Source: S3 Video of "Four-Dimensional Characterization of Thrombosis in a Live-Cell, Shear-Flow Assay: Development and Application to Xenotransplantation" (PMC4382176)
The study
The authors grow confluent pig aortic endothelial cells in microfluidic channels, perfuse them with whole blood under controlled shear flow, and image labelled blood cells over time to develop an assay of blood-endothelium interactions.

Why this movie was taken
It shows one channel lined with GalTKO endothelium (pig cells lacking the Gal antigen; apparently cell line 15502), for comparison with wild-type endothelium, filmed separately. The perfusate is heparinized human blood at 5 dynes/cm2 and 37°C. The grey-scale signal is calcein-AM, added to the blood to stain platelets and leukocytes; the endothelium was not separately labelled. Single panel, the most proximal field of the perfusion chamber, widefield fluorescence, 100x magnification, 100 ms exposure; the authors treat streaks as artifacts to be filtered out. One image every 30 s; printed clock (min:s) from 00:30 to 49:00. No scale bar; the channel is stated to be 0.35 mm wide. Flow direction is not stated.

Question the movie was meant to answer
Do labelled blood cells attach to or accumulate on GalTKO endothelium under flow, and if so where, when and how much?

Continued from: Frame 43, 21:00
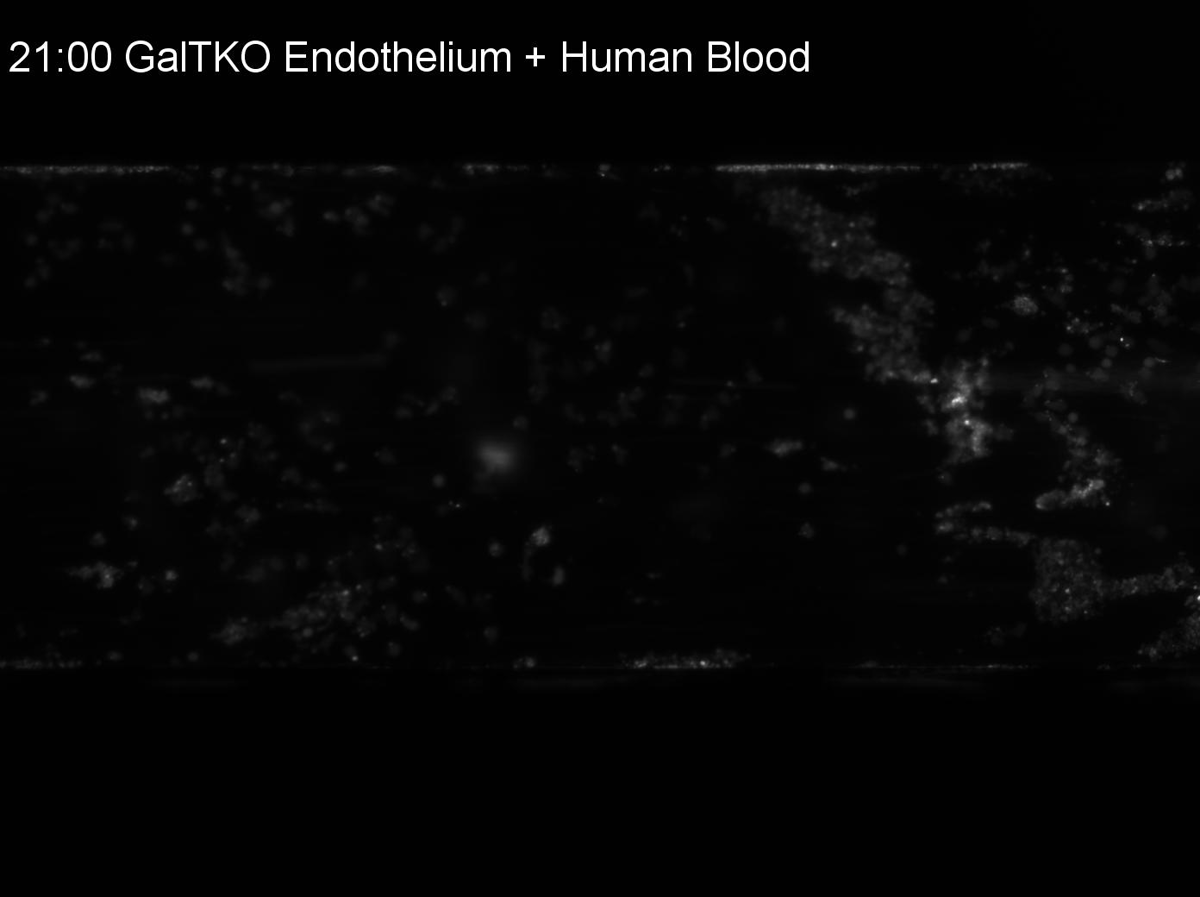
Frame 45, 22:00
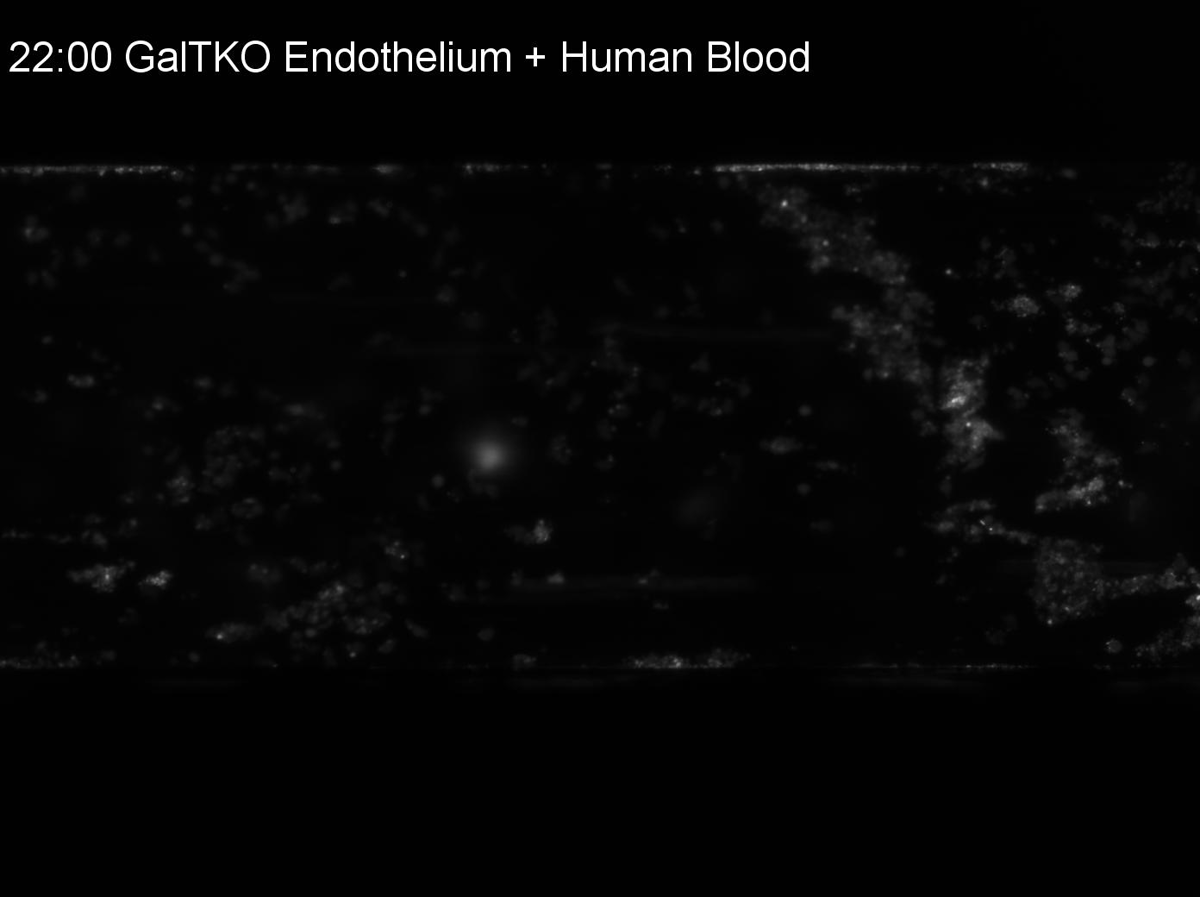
The endothelium meets its largest calcein-rich mass yet and does not keep it. At 21:30 it is roughly 200-250 µm long if the channel width sets the scale, probably a multicellular aggregate, though glare enlarges it. Unlike the earlier smeared bodies, it shows sharp irregular edges and internal gaps, so it was nearly stationary during the exposure, perhaps catching on the lining. A faint strand points from it to the mid-channel haze, hinting at a tether, but overlap is possible. By 22:00 the mass is gone.

Beneath it, several leukocyte clumps remain close to their earlier places, and nearby cells have gathered into a dim granular patch, through crawling or platelets left behind. The haze persists, brighter than at 21:00 and rounder, which fits an attached aggregate.

In the joined deposit at the slanting patch's end, one strong focus remains while the edge focus is gone, so not every spot seen at 21:00 was stable. Small bright spots, probably newly bound cells, appear in the slanting patch's main body, while the newer oblique band loses continuity at one end.

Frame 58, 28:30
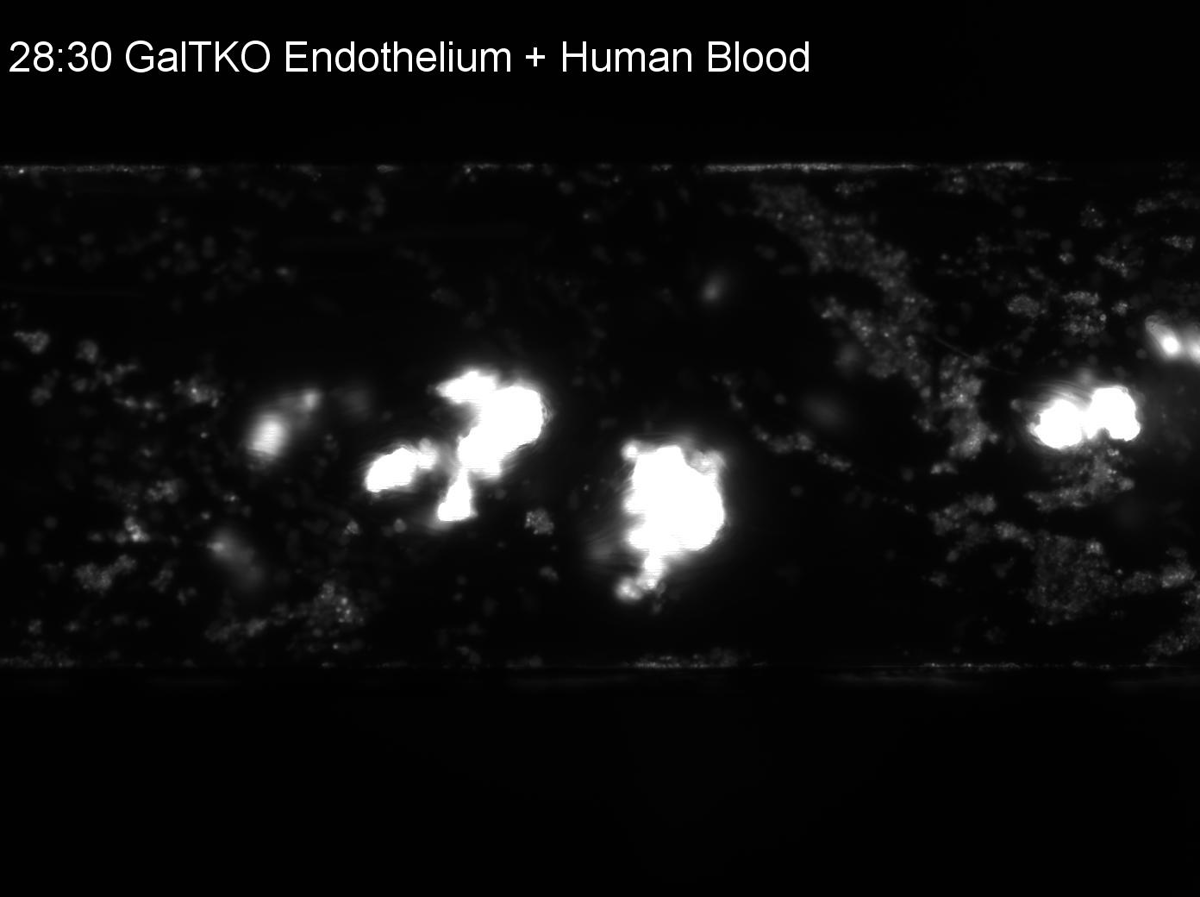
Large cell aggregates are now growing in place above the mid-channel lining, the first accumulation here that looks like thrombus. The haze brightens slowly until 24:00, more than doubles by 25:00 and puts out an arm by 26:30; a second haze, already faint at 22:00, becomes a compact bright body at 26:30. The first mass's saturated area then jumps from about 400 to 2,900 µm² in 30 s. Both become lobed masses, roughly 100 µm across the flow by 28:30 if the channel width sets the scale, though glare exaggerates this. Their persistence confirms held aggregates; their defocused start suggests projection into flow or attachment to the opposite wall.

Growth in such jumps points to capture of circulating aggregates, with platelet and leukocyte recruitment through αIIbβ3 and P-selectin-PSGL-1 adding to it. A bright spot on the oblique platelet band likewise becomes a large mass between 27:30 and 28:00 and is paired by 28:30, so an established platelet deposit can also seed bulk growth. Other masses hold near the field's edge.

The slanting and largest patches do not expand, but the joined deposit brightens further and a thin granular strand reaches toward mid-channel. A granular clump beside the masses remains attached.

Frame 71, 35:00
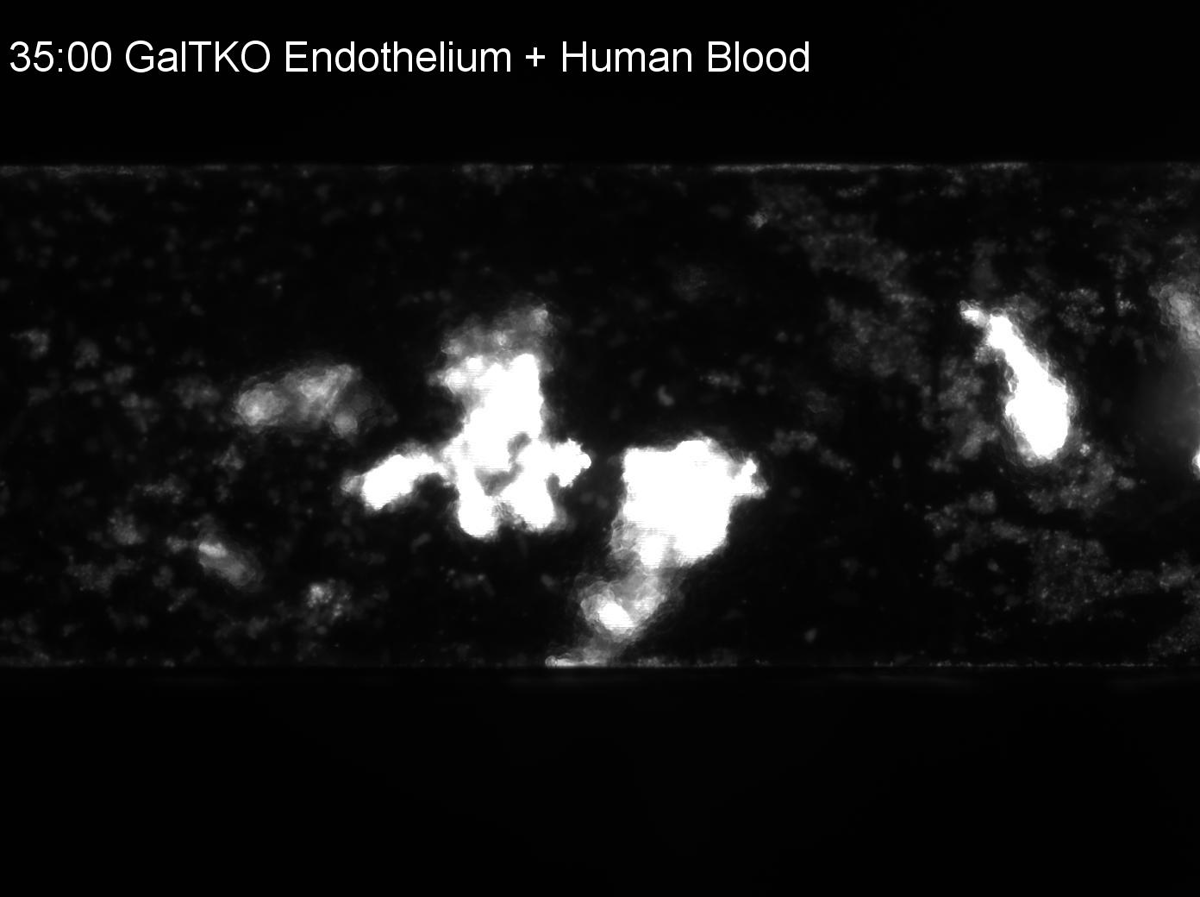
The thrombi are turning into a partial obstruction, growing in a burst and then remodelling. By 30:30 the first mass has added lobes that cover the neighbouring granular clump, while two bodies beside the second mass merge with it. The bright area stops rising then, although a bridge reaches the side wall by about 31:30 and persists. By 35:00 the masses together span about 70% of the channel width in projection, with open lumen beside them.

Passing cells suggest that flow is diverted and then slowed. A streak bows around the first mass at 29:30 at nearly 3 mm/s, if the channel width sets the scale. Streaks at 30:00 and 31:30 imply about 1.2-1.4 mm/s, those at 30:30 and 32:00 only about 0.2-0.5 mm/s, and none is clear later. Too few are visible to measure flow, but weaker delivery could explain why growth stalls.

The first mass then opens internal clefts while keeping its position, and its two round end bodies give way to a ragged fringe. Platelet contraction, cell loss or dye loss could do this. The paired mass becomes one body elongated obliquely across the flow. The platelet patches look fainter and blurred, possibly from focus drift and glare, so this does not establish platelet loss.

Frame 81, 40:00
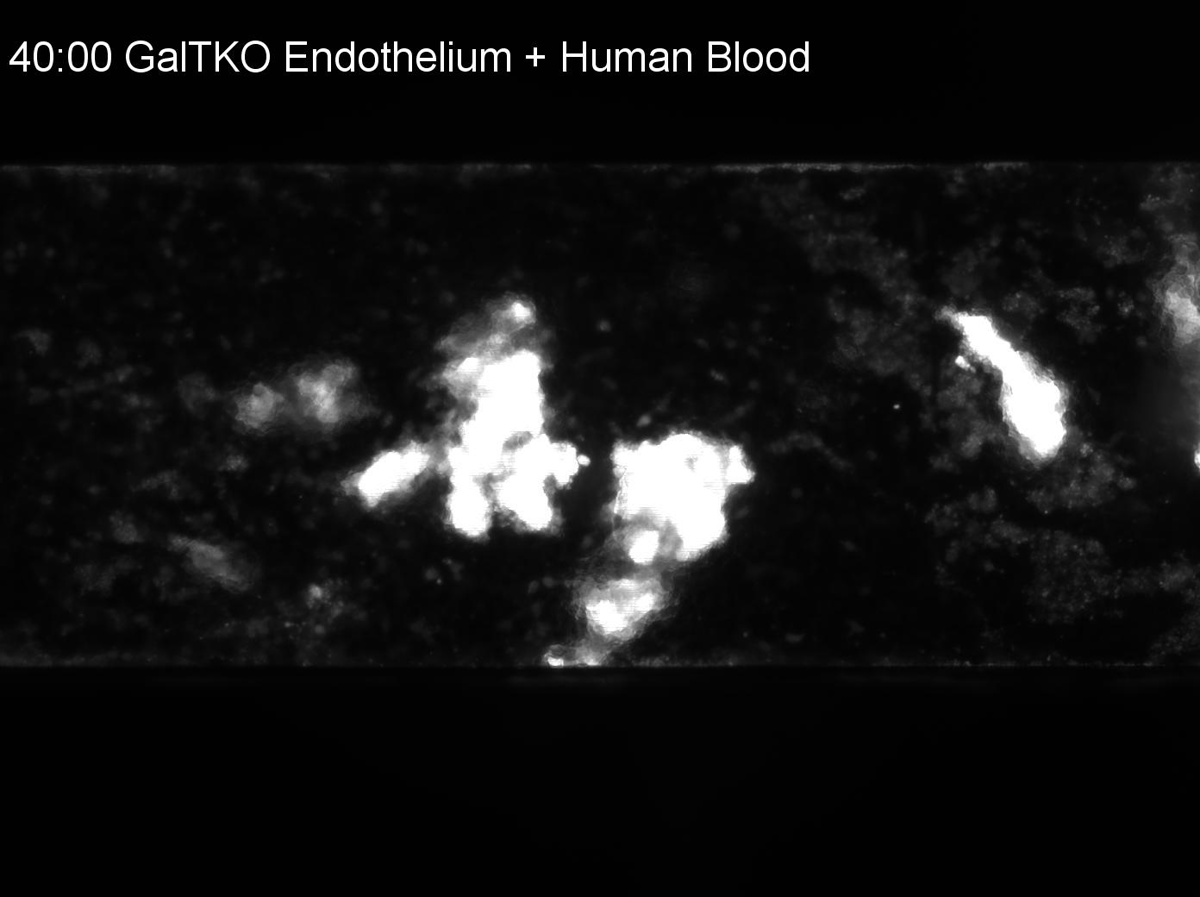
The thrombi have largely stopped growing and are slowly rearranging while still anchored. The two mid-channel masses keep most of their outline and still occupy a similar share of the channel. The second shifts by roughly 8 µm along the flow axis, if the channel width sets the scale, and its link toward the side wall becomes more segmented, with a distinct rounded body at the neck. The first mass's side arm also becomes more clearly separated. Platelet contraction through myosin and αIIbβ3 could pull loosely packed regions apart, although flow could deform them too.

The oblique mass tilts as its narrow end moves about 15 µm while its broad end hardly moves, so it is probably anchored there. A small bright cell or cluster appears on its flank by 38:30 and persists, so limited recruitment or protrusion continues.

No clear streaks appear, consistent with poor delivery of new cells, but too few pass to prove it. The neighbouring haze dims and separates into two bodies, and leukocytes on the lining fade further; dye loss, focus or detachment could explain this.

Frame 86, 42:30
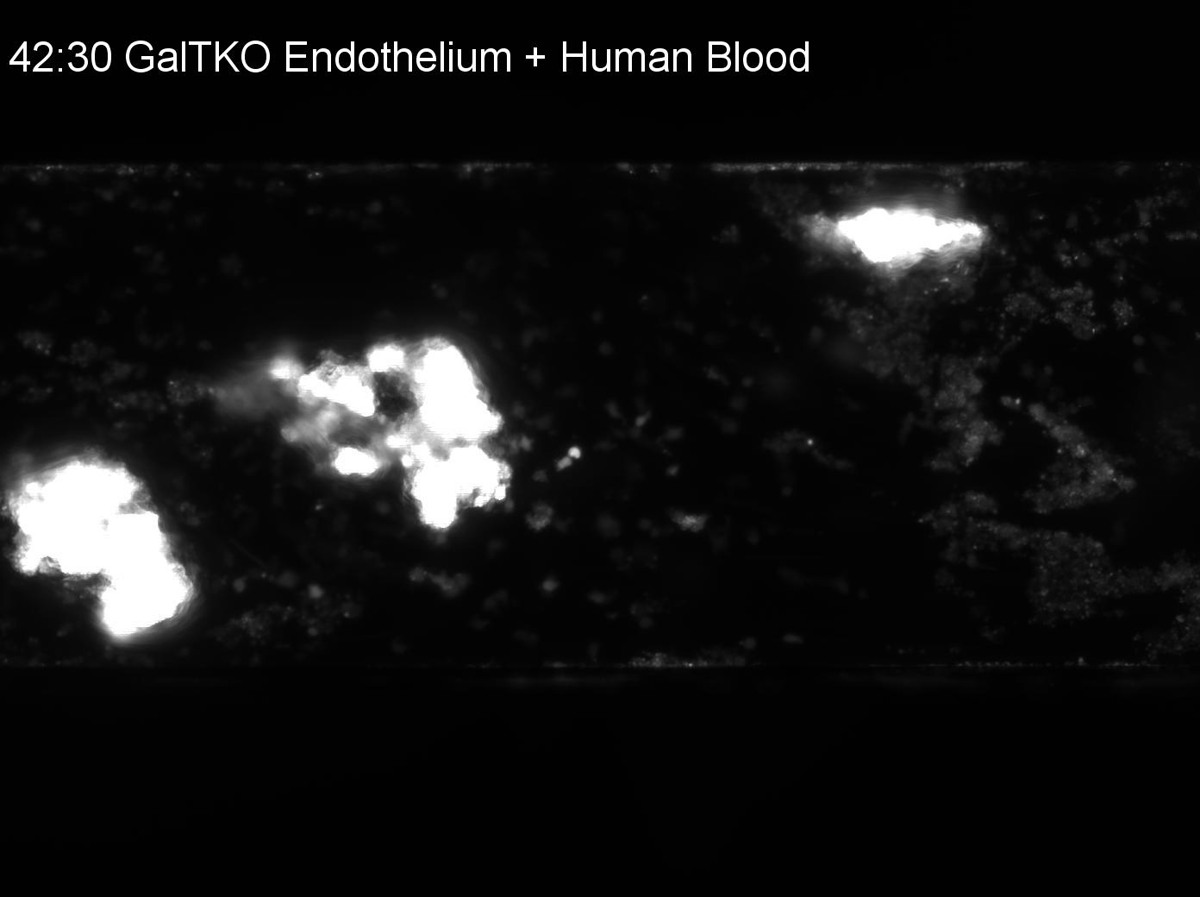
The thrombi are failing at their anchors and moving downstream, so the apparent stability at 40:00 was temporary. Within 30 s the second mass tears from its mid-channel site and link to the side wall and lodges against the first, possibly with the oblique mass, which vanishes then. It slides past by 41:30 and nearly stops farther along by 42:30. Its old footprint retains only scattered cells, so cohesion within the mass, probably through αIIbβ3, exceeded its grip on the lining.

The first mass holds but deforms: its core shifts about 40 µm, if the channel width sets the scale, and a cavity opens between it and the neighbouring bodies. Another mass enters from upstream and creeps along the opposite wall at roughly 1-3 µm/s. So many masses yielding in the same 30 s suggests a shared rise in drag, perhaps returning flow or one mass striking the next. A streak suggests blood moving near 1 mm/s again, so transient bonds or friction probably retard the creeping mass.

Platelet patches and leukocytes stand out again as glare recedes, so their earlier fading was not wholesale detachment.

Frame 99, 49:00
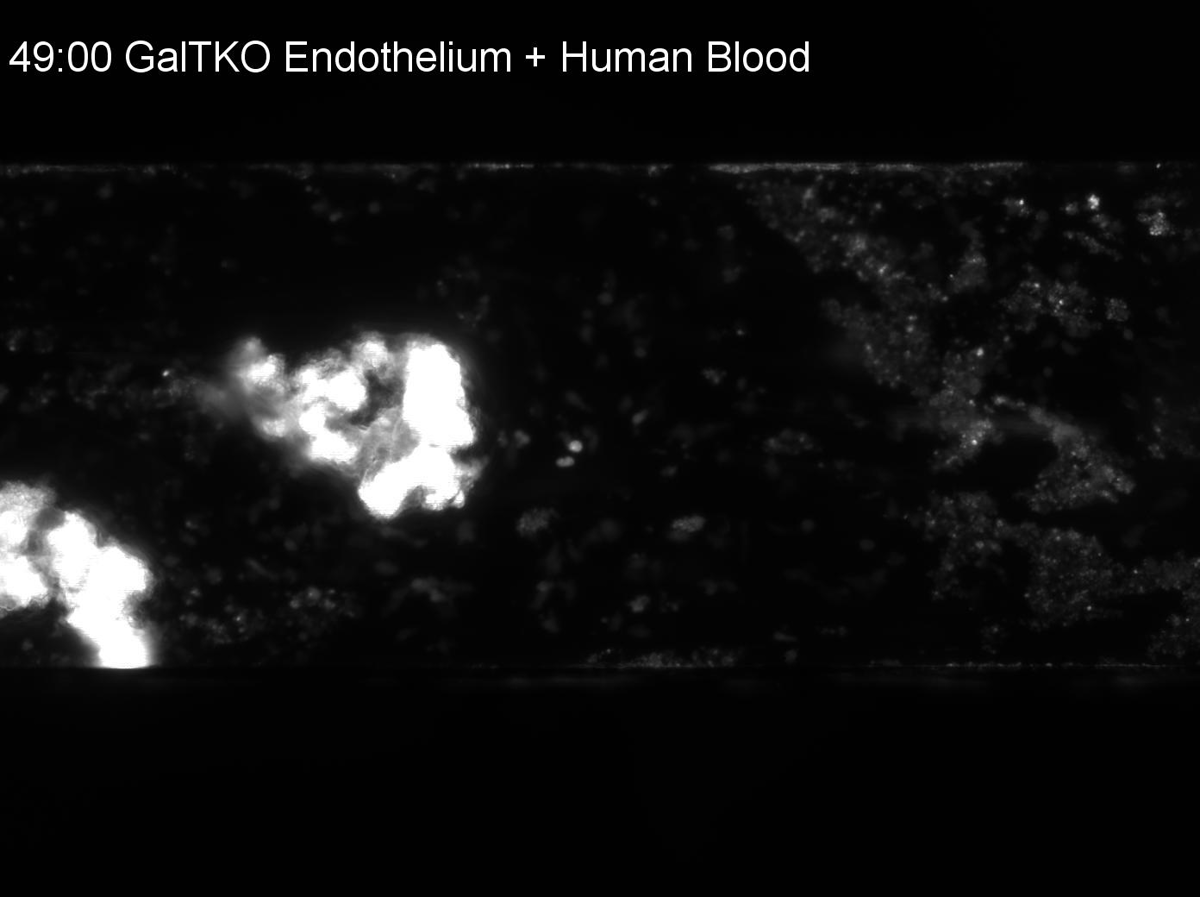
The thrombi are now mainly being cleared and pulled downstream, while a thinner layer of platelets and leukocytes keeps its hold on the lining. The mass creeping along the wall vanishes by 43:30, too fast to follow; a small bright remnant is gone by 44:30. A granular platelet band persists on the lining it passed, and becomes clearer, through continued capture or focus.

The detached mass is only partly arrested: it creeps roughly 30 µm downstream over the interval, if the channel width sets the scale, and a cleft splits it into lobes. After 48:00 one lobe swings to the side wall. The first mass stays anchored, but its core shifts about 20 µm and its cavity becomes narrower and partly filled. Slow yielding of αIIbβ3-linked platelets under drag, perhaps with contraction, would fit.

Streaks at 46:00 and 47:00 imply blood at about 1 mm/s, so flow persists. GalTKO endothelium therefore permitted bulk thrombosis here, though much of it proved poorly anchored.

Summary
Blood cells met the GalTKO endothelium in three ways. Platelets, probably held by von Willebrand factor or exposed matrix and then αIIbβ3, occupied granular patches from the start. These filled in, joined and brightened by about 20:00-22:00. Leukocytes arrested singly, were moving by 02:00, crawled across the flow by 03:30, and by 09:00 had gathered in separate neighbourhoods, probably through selectins and β2 integrins.

Large calcein-rich bodies, probably aggregates, passed from the first minutes and again, larger, from 09:30, without leaving visible clumps. One at 21:30 was nearly stationary, perhaps briefly caught. A mid-channel haze, faint from about 17:30, persisted, then grew in jumps into lobed thrombi between 26:30 and 30:30. By 35:00 they spanned about 70% of the channel width in projection.

Passing cells slowed as growth stalled, and the masses remodelled. After 40:00 several masses shifted together: one thrombus tore free, and another left along the wall by 43:30. At 49:00 one thrombus remained anchored mid-channel and the detached mass lay farther along, while thinner platelet and leukocyte deposits persisted. Heparin and Gal loss therefore did not prevent thrombosis here.

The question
The movie partly answers it. Labelled cells clearly attach and accumulate: platelet patches at 00:30, leukocyte neighbourhoods at 09:00, joined platelet deposits at 22:00, and bulk thrombi from 28:30 to 49:00. Sites are patchy: platelets mostly toward one end and along side walls, leukocytes between them, the largest thrombi mid-channel and another on a platelet deposit. Streaks at 12:30 show passage, not adhesion.

Near-saturated signal covers about 6% of the channel at 35:00 and 4.5% at 49:00. In the companion wild-type film it covers about 28% and 42%, after platelet patches had already spread widely by 09:00. That fits less adhesion without Gal, but it is one channel each. Projected area is not volume, glare enlarges the thrombi, and focus varies. The single dye does not distinguish platelets from leukocytes, and hazy masses might sit on the opposite wall.

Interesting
1. Bulk thrombi grew in jumps: the first mass's saturated area rose about sevenfold in 30 s by 27:00, and another mass replaced a small bright spot on a platelet deposit between 27:30 and 28:00. Captured circulating aggregates may feed thrombi faster than single cells. Jumps: quite sure; capture: a guess. Test: confocal z-stacks, faster imaging, upstream filtration and empty-channel controls.

2. The detached thrombus moved as a piece and left only scattered cells behind, so its cohesion probably exceeded its anchorage. Heparin-limited fibrin might weaken the base, and a rise in drag might have triggered it, since several masses yielded in the same 30 s. Detachment: quite sure; cause: speculative. Test: label fibrin and von Willebrand factor, vary the anticoagulant, record pressure, and step the shear.

3. Leukocytes crawled across the flow and clustered, suggesting locally activated endothelium or recruitment by bound cells. Clustering: sure; crawling: fairly sure, since 30 s sampling allows swaps; cause: unknown. Test: image every 1-2 s with CD45 and CD41 labels, stain pig E-selectin, ICAM-1 and VE-cadherin, and block β2 integrin or P-selectin.

